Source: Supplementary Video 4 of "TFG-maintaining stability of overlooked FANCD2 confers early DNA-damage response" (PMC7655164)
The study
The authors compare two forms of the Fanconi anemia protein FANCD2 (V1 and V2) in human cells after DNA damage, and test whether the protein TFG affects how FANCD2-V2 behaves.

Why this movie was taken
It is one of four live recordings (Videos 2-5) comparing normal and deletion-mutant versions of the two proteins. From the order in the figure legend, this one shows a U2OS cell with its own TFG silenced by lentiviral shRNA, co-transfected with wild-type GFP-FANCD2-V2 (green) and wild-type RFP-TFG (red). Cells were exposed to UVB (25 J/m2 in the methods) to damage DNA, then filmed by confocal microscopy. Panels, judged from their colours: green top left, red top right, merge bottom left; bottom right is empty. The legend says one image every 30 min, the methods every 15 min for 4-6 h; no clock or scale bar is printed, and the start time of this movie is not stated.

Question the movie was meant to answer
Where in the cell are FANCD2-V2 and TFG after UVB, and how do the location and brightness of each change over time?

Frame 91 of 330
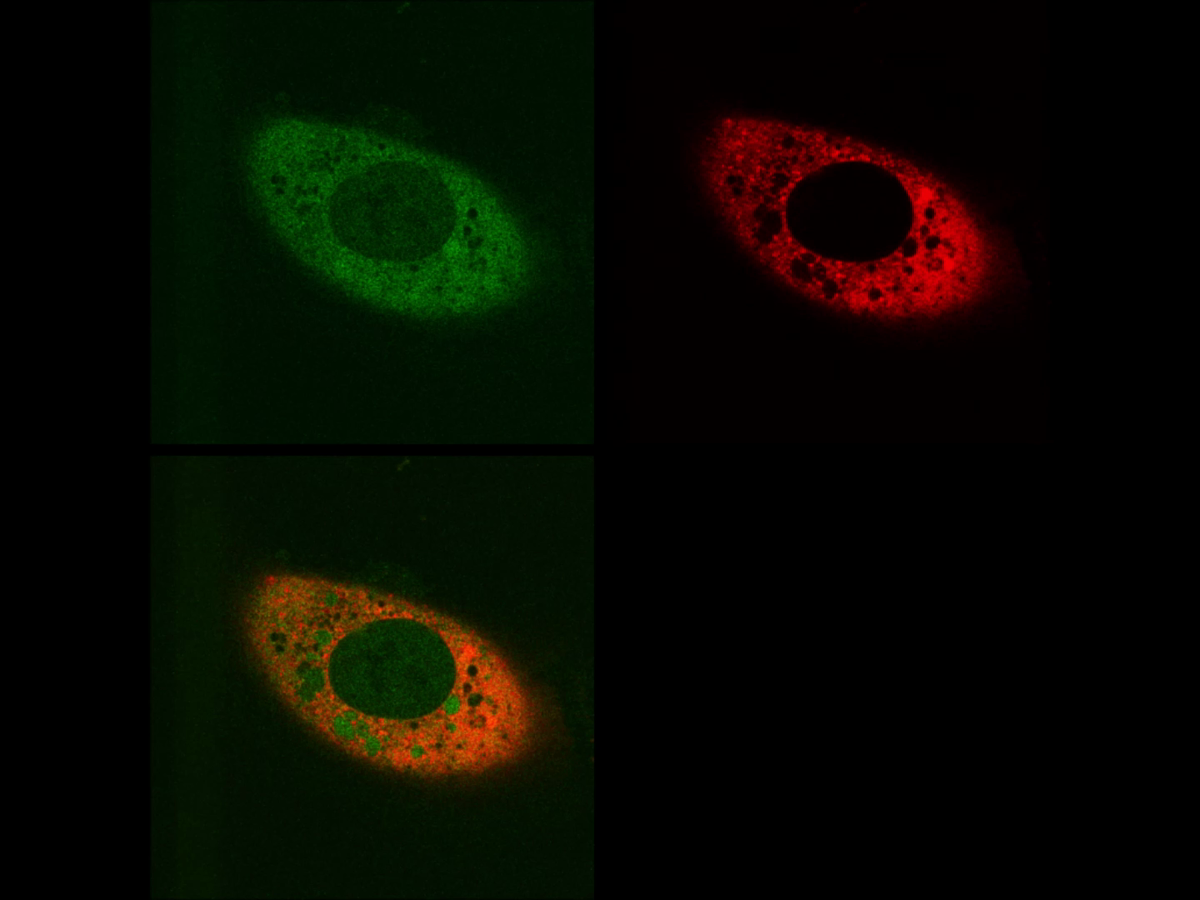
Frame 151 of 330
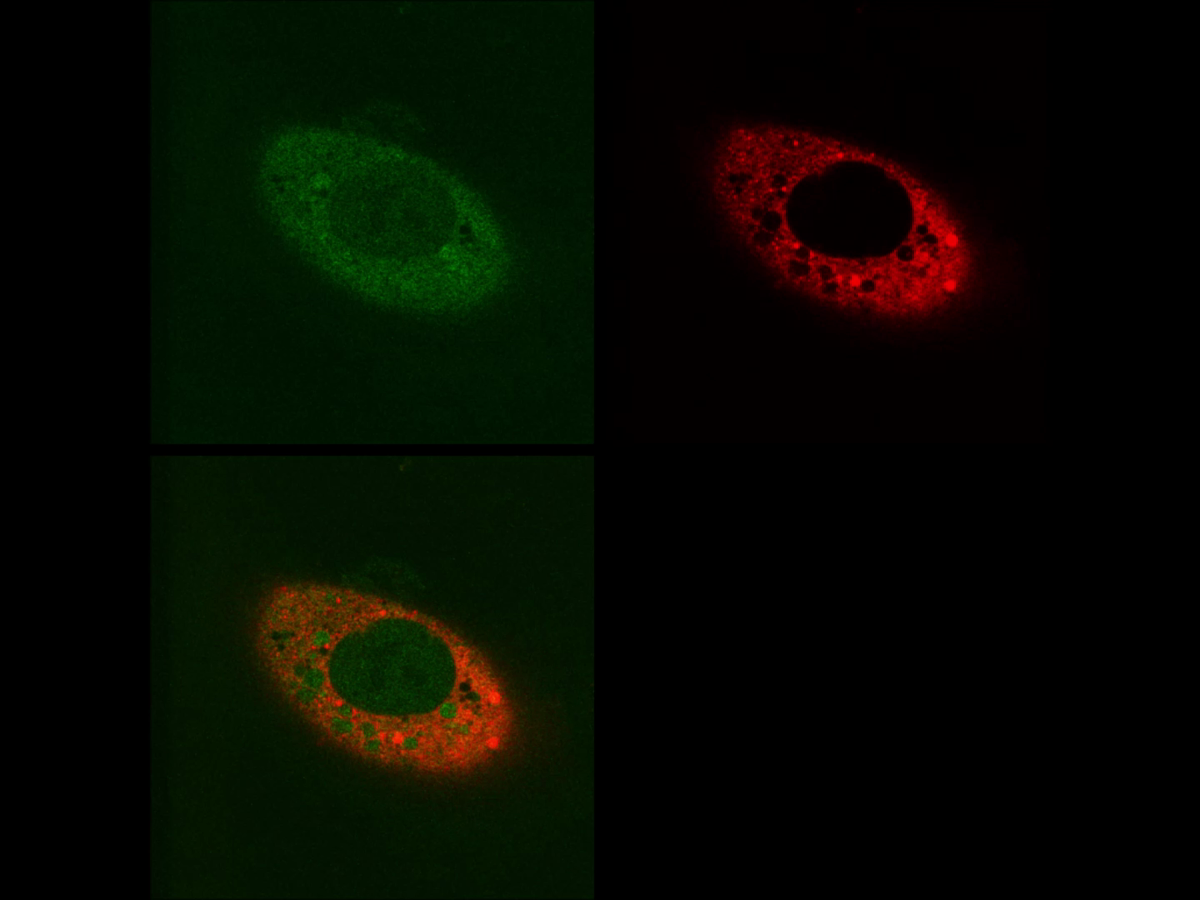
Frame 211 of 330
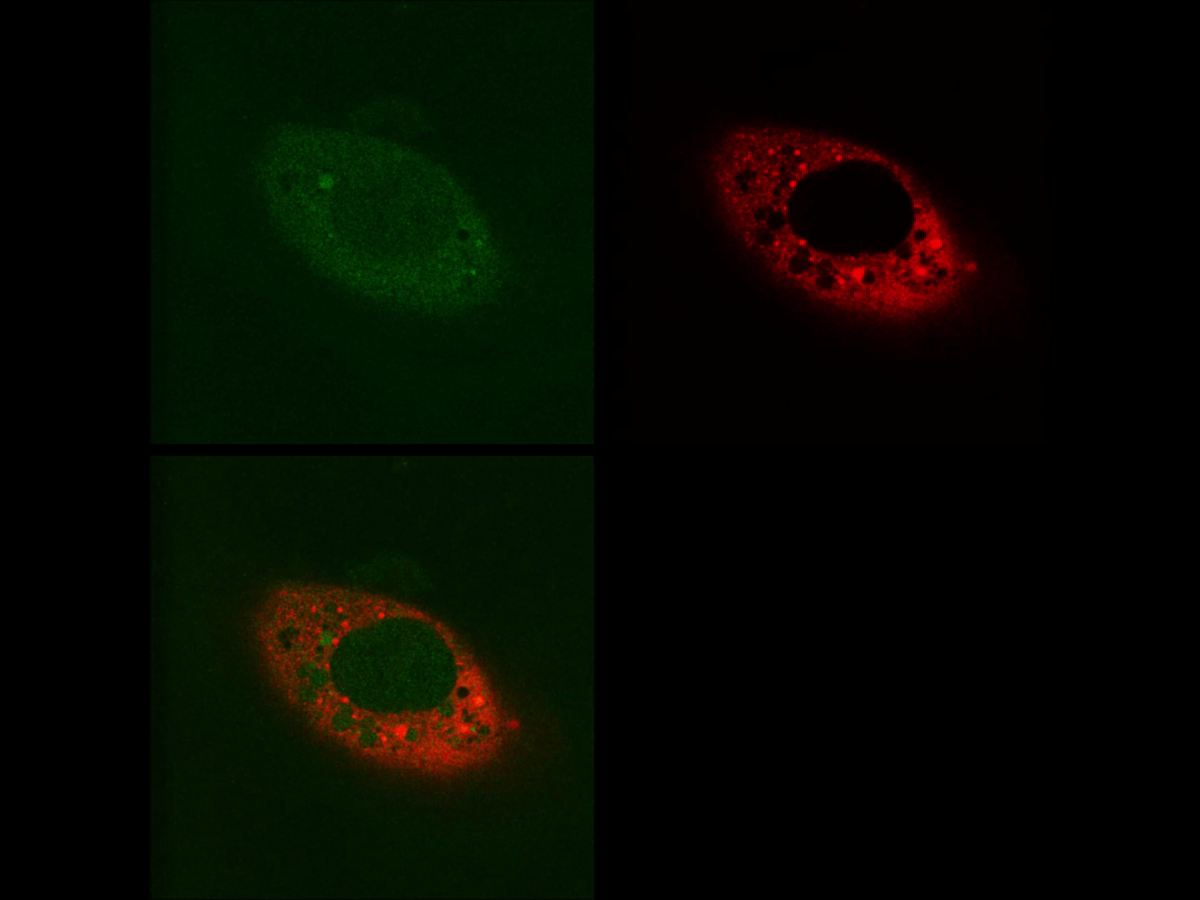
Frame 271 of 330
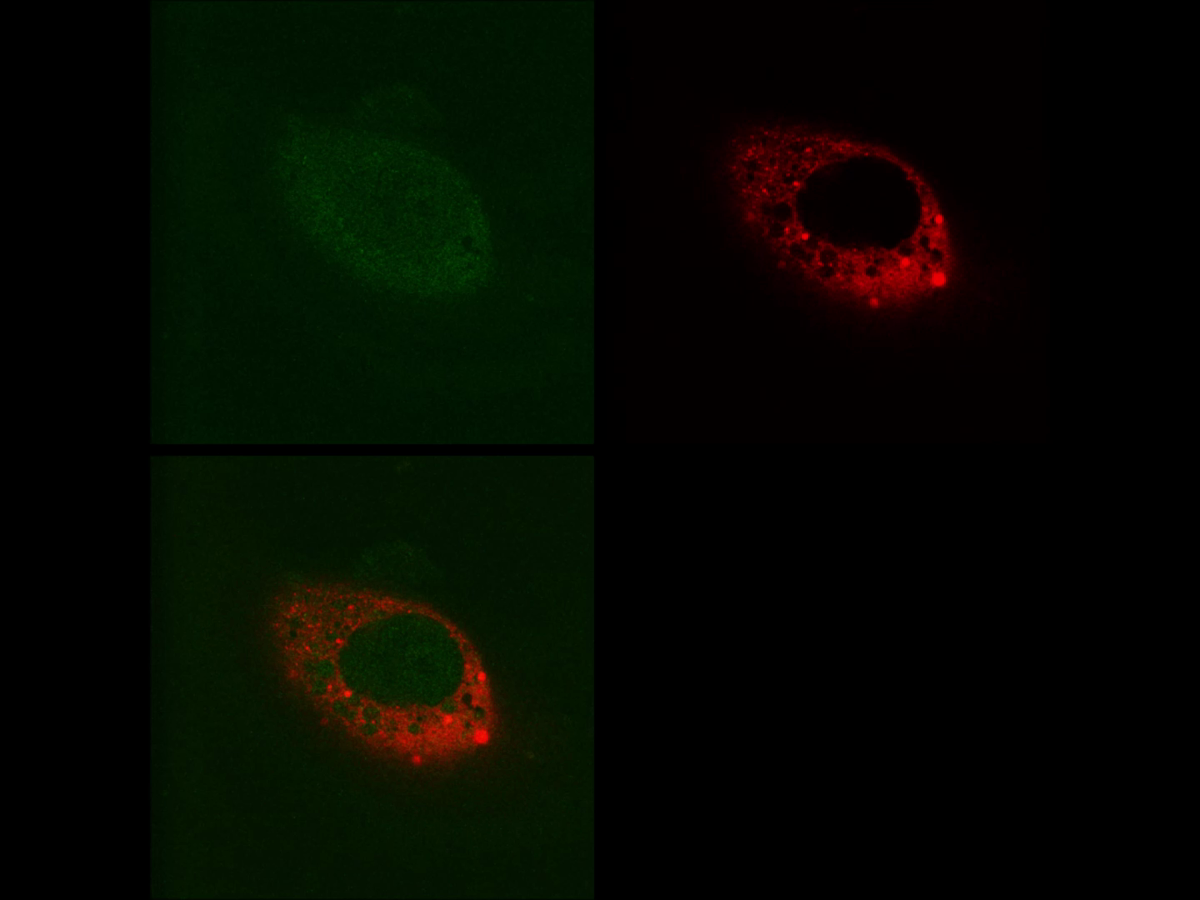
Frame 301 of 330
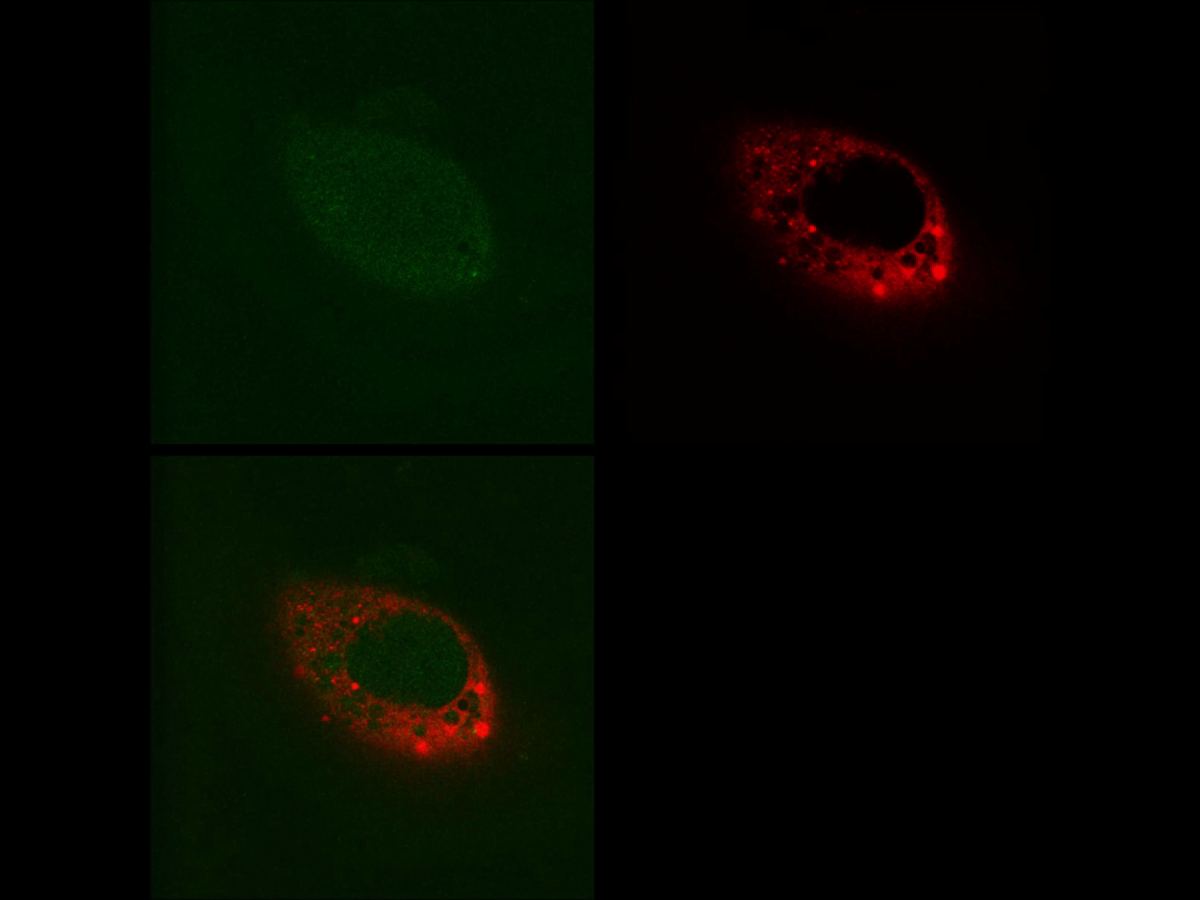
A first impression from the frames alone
Finely granular TFG condenses into rounded bodies that become fewer and larger where TFG was densest. Seen: TFG is finely granular in frames 1-61. A few distinct bodies are visible by frame 121, are clear at 151-181, cluster at 241, and are a few large bodies at 271-301, while the granular pool thins. Large bodies form in the TFG-dense end and only small puncta form in the TFG-poor end, as expected if assembly depends on local concentration. Established: overexpressed TFG can form growing, fusing condensates in other cells [PMC12009431]. Inference: coarsening here may be condensation, but clustered ER exit sites, aggregates or lysosomal uptake remain possible, and no merger is resolved. RFP bodies also occur in Videos 2, 3 and 5, so this is not specific to this protein pair.

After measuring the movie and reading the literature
TFG protein gathers into round bodies after UVB
In three of three UVB-treated cells filmed making extra red TFG, the protein goes from an even grainy spread to several bright round bodies, much as overproduced TFG was later reported to do in another human cell line.

The movie contains eleven images of one cell, each repeated about thirty times. TFG starts as a fine grain, stronger at one end, and finishes as several bright round bodies over a thin background. Near-ceiling pixels go from 101 of 1,878 bright pixels to 164 of 338. Compact bodies number 0,0,1,3,3,6,5,3,7,4,8, but the early counts are biased low because the threshold then lies close to the display ceiling. A first bright patch is present by frames 31-61, earlier than stated.

Several measurements go against the stronger reading. Body number does not fall; the decline in all small spots follows the near-halving of in-plane cell area. Body size is flat after the sixth image. The share of red signal in spots rises, but its absolute amount is nearly flat, so loss of the diffuse pool by retraction and bleaching explains much of that rise. Larger bodies favour the dense end in 5 of 11 images, including the last four, and the other end in 3. That end is also the one that retracts, so an effect of local concentration is untested.

Bodies also emerge in both other cells with wild-type RFP-TFG, making three of three. Video 2 is the most useful: it is unclipped at the start and its in-plane area changes little, though the cell is cut by the frame and its counts are not monotonic. Two movies with RFP-FANCD2-V1 show no red cytoplasmic bodies, a weak control because that fusion is nuclear. One cell with TFG lacking aa5-100 has bodies from its first image.

What is seen is emergence of bodies in three cells. Their cause and material state are not tested. Condensation of overexpressed TFG is the best explanation because PMC12009431 reports the same order of events in HeLa cells, with fusion, photobleaching and several tags. Aggregation, lysosomal uptake and bodies moving into the section remain possible.

The source paper prints this recording to 2.5 h in Figure 3C and uses it for FANCD2-V2 timing; no passage read mentions TFG bodies. A link to UVB, to retraction, or to loss of the PB1 region would be new, but without an unirradiated control and with one cell per condition it cannot be claimed. The finding is an unreported, ordinary example of known TFG behaviour.

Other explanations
1) Bodies entering the section, with loss of the diffuse pool by retraction and bleaching (about 12% as sole cause; very likely contributes). For: flat net body signal, retracting and blurred dense end. Against: Video 2 gains bodies while its in-plane area stays near 100,000 px (98,997 to 100,800), although that cell is cut by the frame edge and one side retracts. No z-stack.
2) Misfolded aggregates of an overexpressing or dying cell (about 12%). For: vacuolated, retracting cell; published TFG condensates are themselves low-mobility. Against: bodies are scattered and round, which does not exclude it.
3) Lysosomal or autophagic uptake (about 6%). For: several bodies lie beside dark vacuoles. Against: none with RFP-FANCD2-V1, a weak control. No marker.
4) Clustered ER exit sites: compatible with condensation, since TFG normally sits there; untestable without markers.
5) Display or codec artefact as sole cause: unlikely; large bodies reach 2-3.6 times local background in separate images and bodies recur in Videos 2 and 3.

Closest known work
PMC12009431 (opened), the nearest: overexpressed TFG in HeLa starts dispersed, suddenly forms foci that grow and fuse to several microns, with several tags including mCherry; disordered fragments condense in vitro without the N-terminal domain. Same: protein, overexpression, dispersed then bodies. Differs: HeLa, no UVB, minutes, fusion and FRAP shown. Left as new: only the setting (U2OS after UVB) and bodies in a cell with TFG lacking aa5-100.
PMC11251477 (opened): wild-type TFG in Tfg-knockout N2a cells is granular, PB1 and coiled-coil variants more diffuse; fixed cells. This runs against expecting more bodies without PB1.
PMC12262303 (title and abstract opening only): volume compression drives condensates of DCP1A; general precedent.

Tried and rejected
A broad threshold mask merged dense cytoplasm with bodies and was not used for counts, only for area, total red and excess fraction. The compact-body threshold is near the display ceiling in the first two images. The local-contrast detector returns 31 spots in image 1 and 21 in image 11, so it does not separate granules from bodies. FANCD2-V2 recruitment: median green enrichment 1.19 against red 2.13, some margin bodies higher at very low green signal; no crosstalk control, so not interpretable either way. In Video 3, frames 271-300 and 301-330 are the same image (no change at 301; identical values) and are not independent. The first local-contrast script gave no output and was replaced.

